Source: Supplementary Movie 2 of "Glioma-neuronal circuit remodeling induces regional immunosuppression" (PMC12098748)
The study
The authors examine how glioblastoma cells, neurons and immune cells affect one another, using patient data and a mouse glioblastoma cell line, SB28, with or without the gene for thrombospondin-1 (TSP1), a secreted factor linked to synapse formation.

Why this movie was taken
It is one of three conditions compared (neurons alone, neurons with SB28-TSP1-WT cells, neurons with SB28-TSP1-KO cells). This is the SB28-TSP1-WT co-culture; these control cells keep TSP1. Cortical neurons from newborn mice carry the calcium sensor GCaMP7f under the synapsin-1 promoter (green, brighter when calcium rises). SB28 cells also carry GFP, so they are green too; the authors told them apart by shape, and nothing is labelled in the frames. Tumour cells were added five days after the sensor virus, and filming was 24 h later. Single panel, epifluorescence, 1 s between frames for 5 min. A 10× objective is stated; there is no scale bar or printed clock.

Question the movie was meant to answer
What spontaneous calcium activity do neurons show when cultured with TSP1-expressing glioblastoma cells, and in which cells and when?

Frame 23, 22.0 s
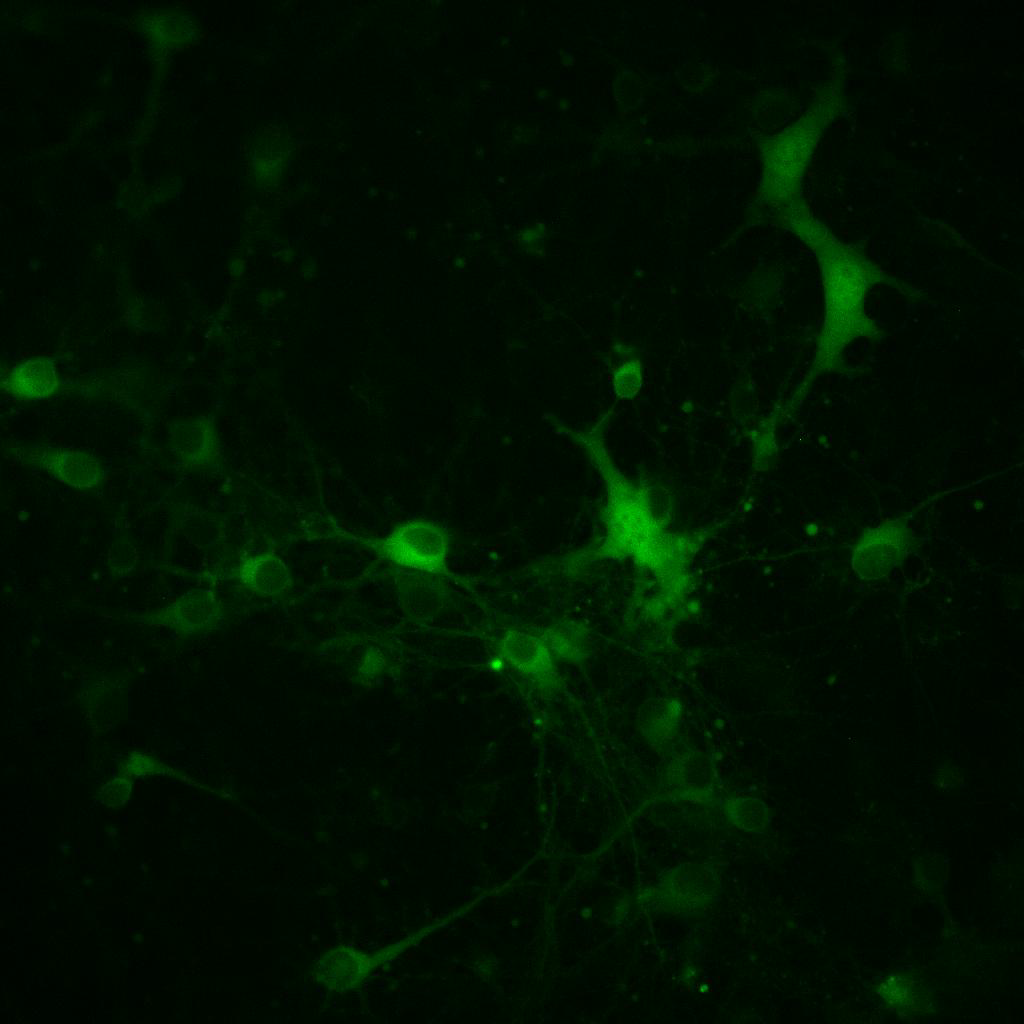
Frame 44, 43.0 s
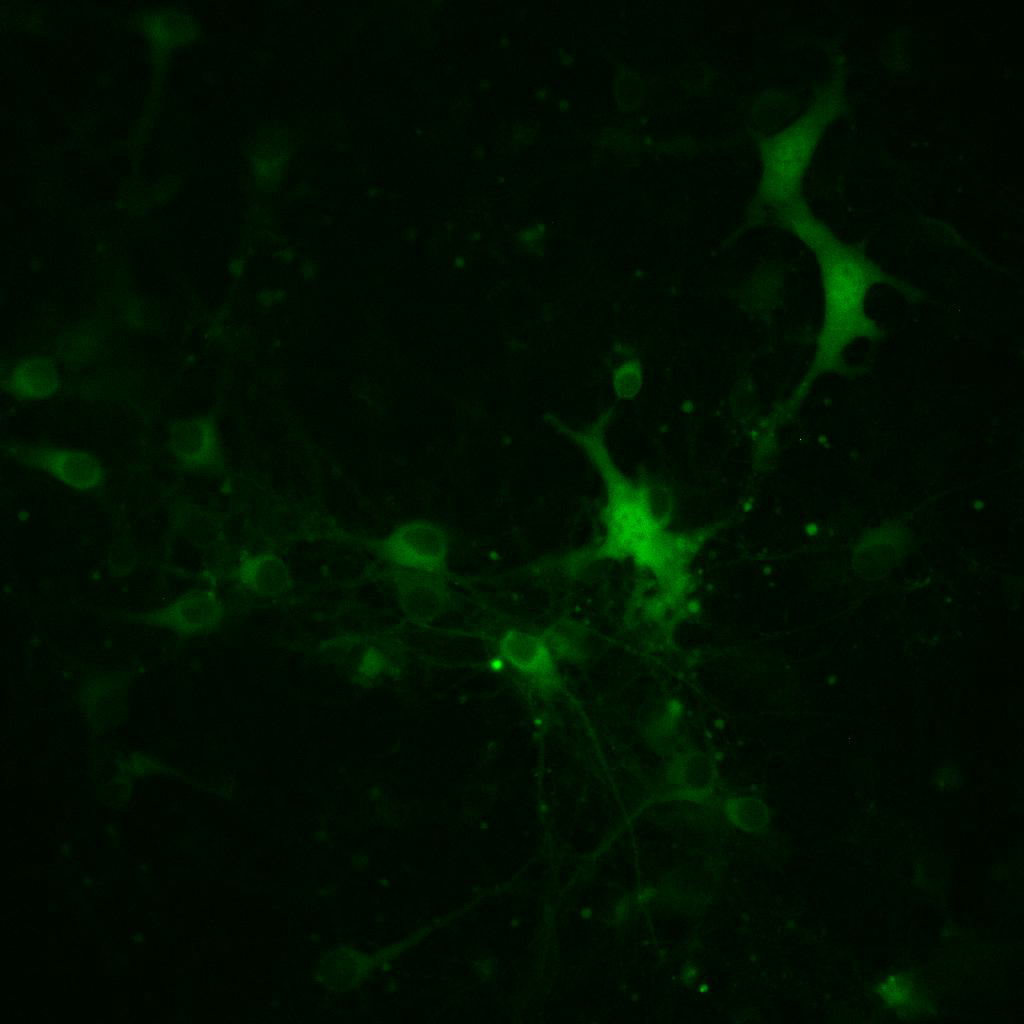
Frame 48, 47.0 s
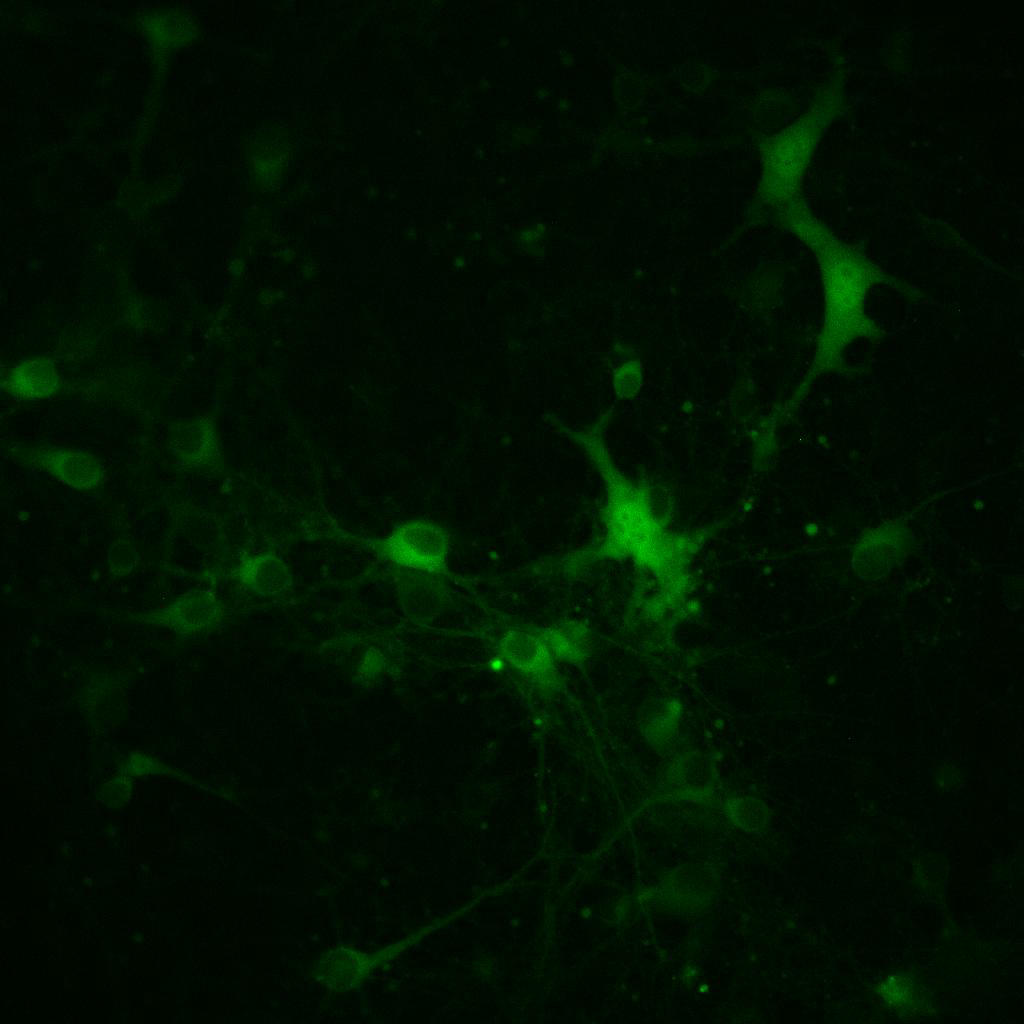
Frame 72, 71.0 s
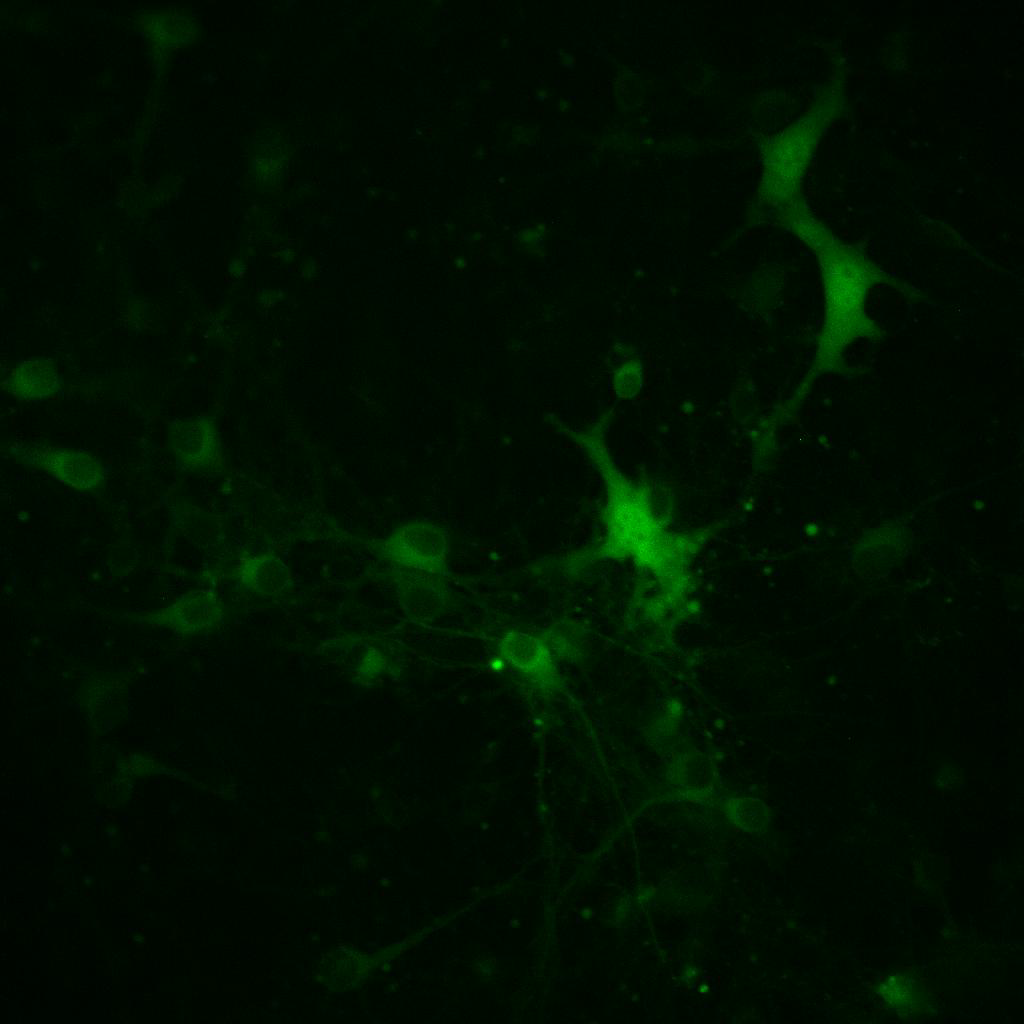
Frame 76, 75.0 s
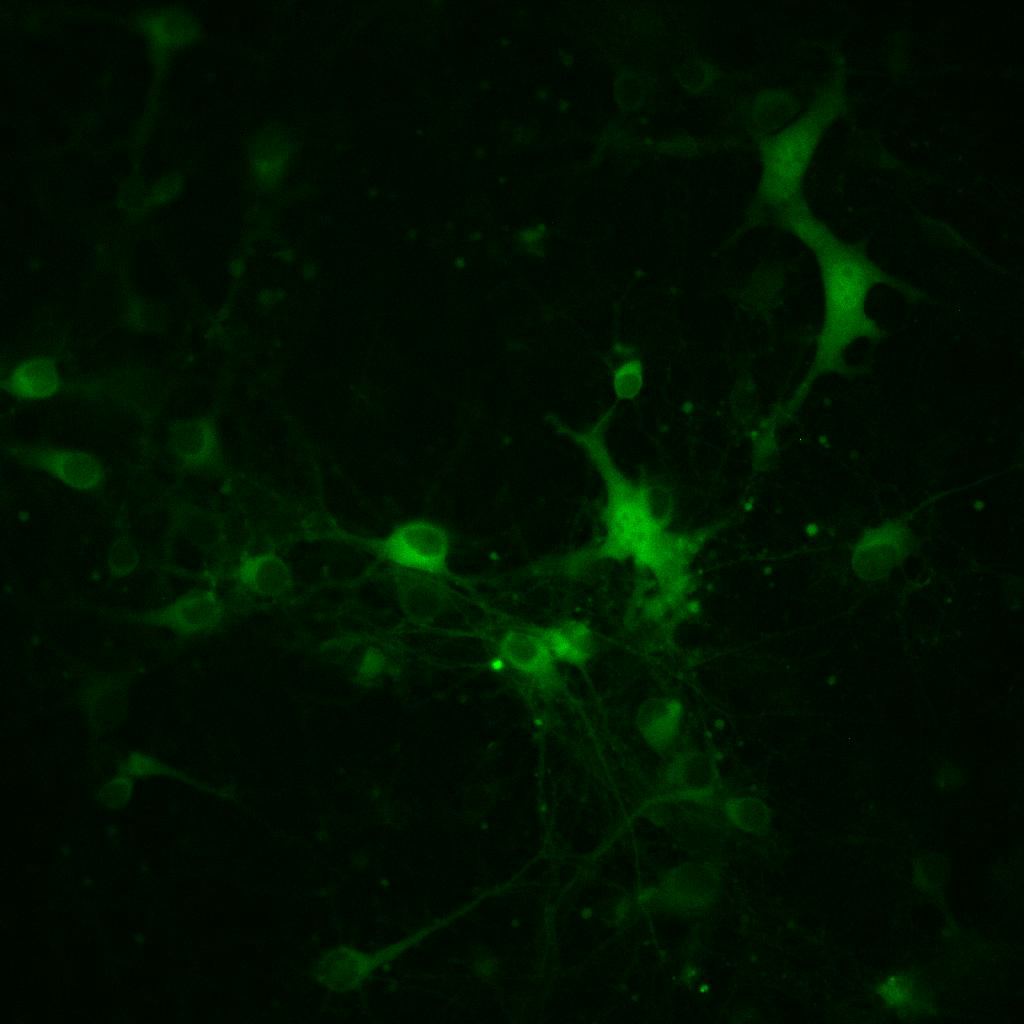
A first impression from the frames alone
Bursts may come in two recruitment patterns, suggesting two coupled subnetworks. Seen: bursts near 72, 152 and 263 s strongly recruit both the tucked soma and the neurons beside the joined tumour cells. The burst at 221 s gives bright far neuron, across soma and paired somata, while the tucked soma is weak and the neurons beside the joined tumour cells are silent. At the same 2 s latency, 22 s shows a bright across soma with only a modest tucked soma, whereas 154 and 265 s show the reverse emphasis. The prelude events at 215 and 283 s use mainly the second set. Rest alone does not explain this: bursts at 113 and 194 s followed about 41-42 s of silence yet were not the strongest in the first set. Inference: two partly separate groups, with variable coupling or variable ignition site. The ninth burst is mixed, with the tucked soma strong and the neurons beside the joined tumour cells weak.

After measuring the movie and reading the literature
Bursts vary in spread; two subnetworks unproven
In one five-minute movie with nine network bursts, 6 of 21 measured neurons lit up at a steady level every time while 12 of 21 almost dropped out of at least one burst, but nine bursts are too few to tell whether this is one network recruiting more or fewer cells or two loosely linked groups.

What limits this case comes first: nine bursts in one field cannot decide between one graded network and two small, loosely linked groups. A planted-split check showed that my test for two kinds of burst finds a 4+5-cell split in 0-9% of trials, and the selection-corrected test in 13-61%. I therefore withdraw the claim that the movie speaks against two groups; it leaves them open.

The differences the reader saw are mostly real. The soma tucked against the mid-mesh neuron and the neurons beside the joined tumour cells are strong in 3 of 9 bursts (72, 152, 263 s). At 221 s the upper neurons are at zero and the tucked soma is at a ninth of its maximum, while the across soma is bright. Two seconds after the peak, the across/tucked ratio is 2.2 at 22 s but about 0.24 at 154 and 265 s. The small events at 215 and 283 s use the paired somata, but hardly the far neuron.

The second set does not oppose the first as a group in the raw data. The far neuron and the paired somata stay at 56% or more of their maximum in 9 of 9 bursts. Of 21 cells, 6 are steady, 12 nearly drop out of at least one burst, 13 follow burst size measured in other cells, and only 2 run against the first set, weakly. A steady core with graded followers is the simplest reading (about 60%).

Evidence for two groups remains. After correcting for burst size the sets are negatively related (r -0.57, p=0.053), and the second component loads with opposite signs on them. But the groups were picked from the same nine bursts, and a one-gradient model with groups picked after the fact matches that value in 57% of trials. Rest contributes without explaining the order. Ignition site, coupling and cause are untested.

Burst-specific cells also occur in 2 of 8 sampled neurons without tumour cells and 6 of 8 in the KO movie, so they need neither tumour cells nor TSP1. Against my reading, size-following is weaker there (2 of 8, 3 of 8).

Fig. 3c plots such variation unanalysed, from WT traces that do not match this movie; Supplementary Fig. 12 labels the tumour cells and gives per-neuron means only. Subset bursts are known in cultures (PMC4154651). What is left as new is the glioma setting.

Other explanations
1. Two partly separate groups with variable coupling (about 25%). For: size-partial r -0.57, p 0.05-0.07 for the split as given, p=0.03 for the far neuron alone and 0.04 for far plus pairs; residual PC2 (18% of variance, p=0.02) has all five first-set cells negative and all four second-set cells positive. Against: groups were chosen on the same nine bursts, selection-corrected p=0.57 with low power; PC2 contrasts 20 and 263 s with 72 s, not 72/152/263 s with 221 s; far and paired cells never drop out. A strong split over the whole network is unlikely.
2. Recovery from the previous burst as full cause (about 5%; a likely contributor). For: interval against the 12 other cells rho 0.69, p=0.04; first set rho 0.60, p=0.09 (first interval is uncertain). Against: 113 and 194 s followed 41-42 s but were weak or medium; 72 s followed 28 s and was strong. The reader was right that rest alone fails.
3. One idiosyncratic cell, the across soma (about 8%). For: rho -0.20 with size. Against: 293 s has both it and the tucked soma strong.
4. Imaging artefact (about 2%): peak and area agree, local background removed, dropout far above noise, tumour regions change little.
5. Variable ignition site: not testable at 1 frame/s; only 2 of 9 bursts have an informative onset frame.

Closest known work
Nearest, opened: PMC4154651, calcium imaging of clustered neuronal cultures. Bursts about every 30 s typically involve a subset of clusters, and functional communities reflect the most frequent sequences. Same: variable recruitment, similar time scale. Differs: clusters rather than single cells, timing resolved, no tumour cells.
PMC5567348 (opened): cortical network bursts fall into a few recurring propagation patterns tied to leader sites. Differs: electrode timing, no calcium amplitude.
PMC4175468 (opened): two linked, physically confined populations with a dominant side. Differs: imposed compartments.
PMC6554329 (opened): bursts start at several sites and typically recruit the whole network.
PMC3240556 (opened): abstract stating bursts have different motifs.
PMC12790722 (opened): burst generation and inhibition; less close.
Seen only in search lists: PMC3795681, PMC9768383, PMC6214252.
Left as new: only the setting (a glioma co-culture, single-cell amplitudes, one field). No paper on recruitment sets in glioma co-culture came up in one search.

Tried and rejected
Peak versus 7-frame area (same picture, raw A-B 0.01 versus 0.21). Rest interval as sole cause (rejected). Sampling phase and +2 s latency (do not create the contrast). Saturation (present in three cells; does not create the contrast). Duplicate frames (none). Two-cluster silhouette test: null, but the planted-split check in a check shows it has almost no power for the proposed groups, so my earlier use of it against them is withdrawn. Selection-corrected partial correlation: null, low to moderate power. PC2 significance from automatic regions (p=0 in all three movies): not used for subnetworks, because regions on neurites of one cell duplicate each other. First-frame ignition maps: 2 of 9 bursts, too few. Generalising the size gradient to the other movies: not supported (2 of 8 and 3 of 8 cells).

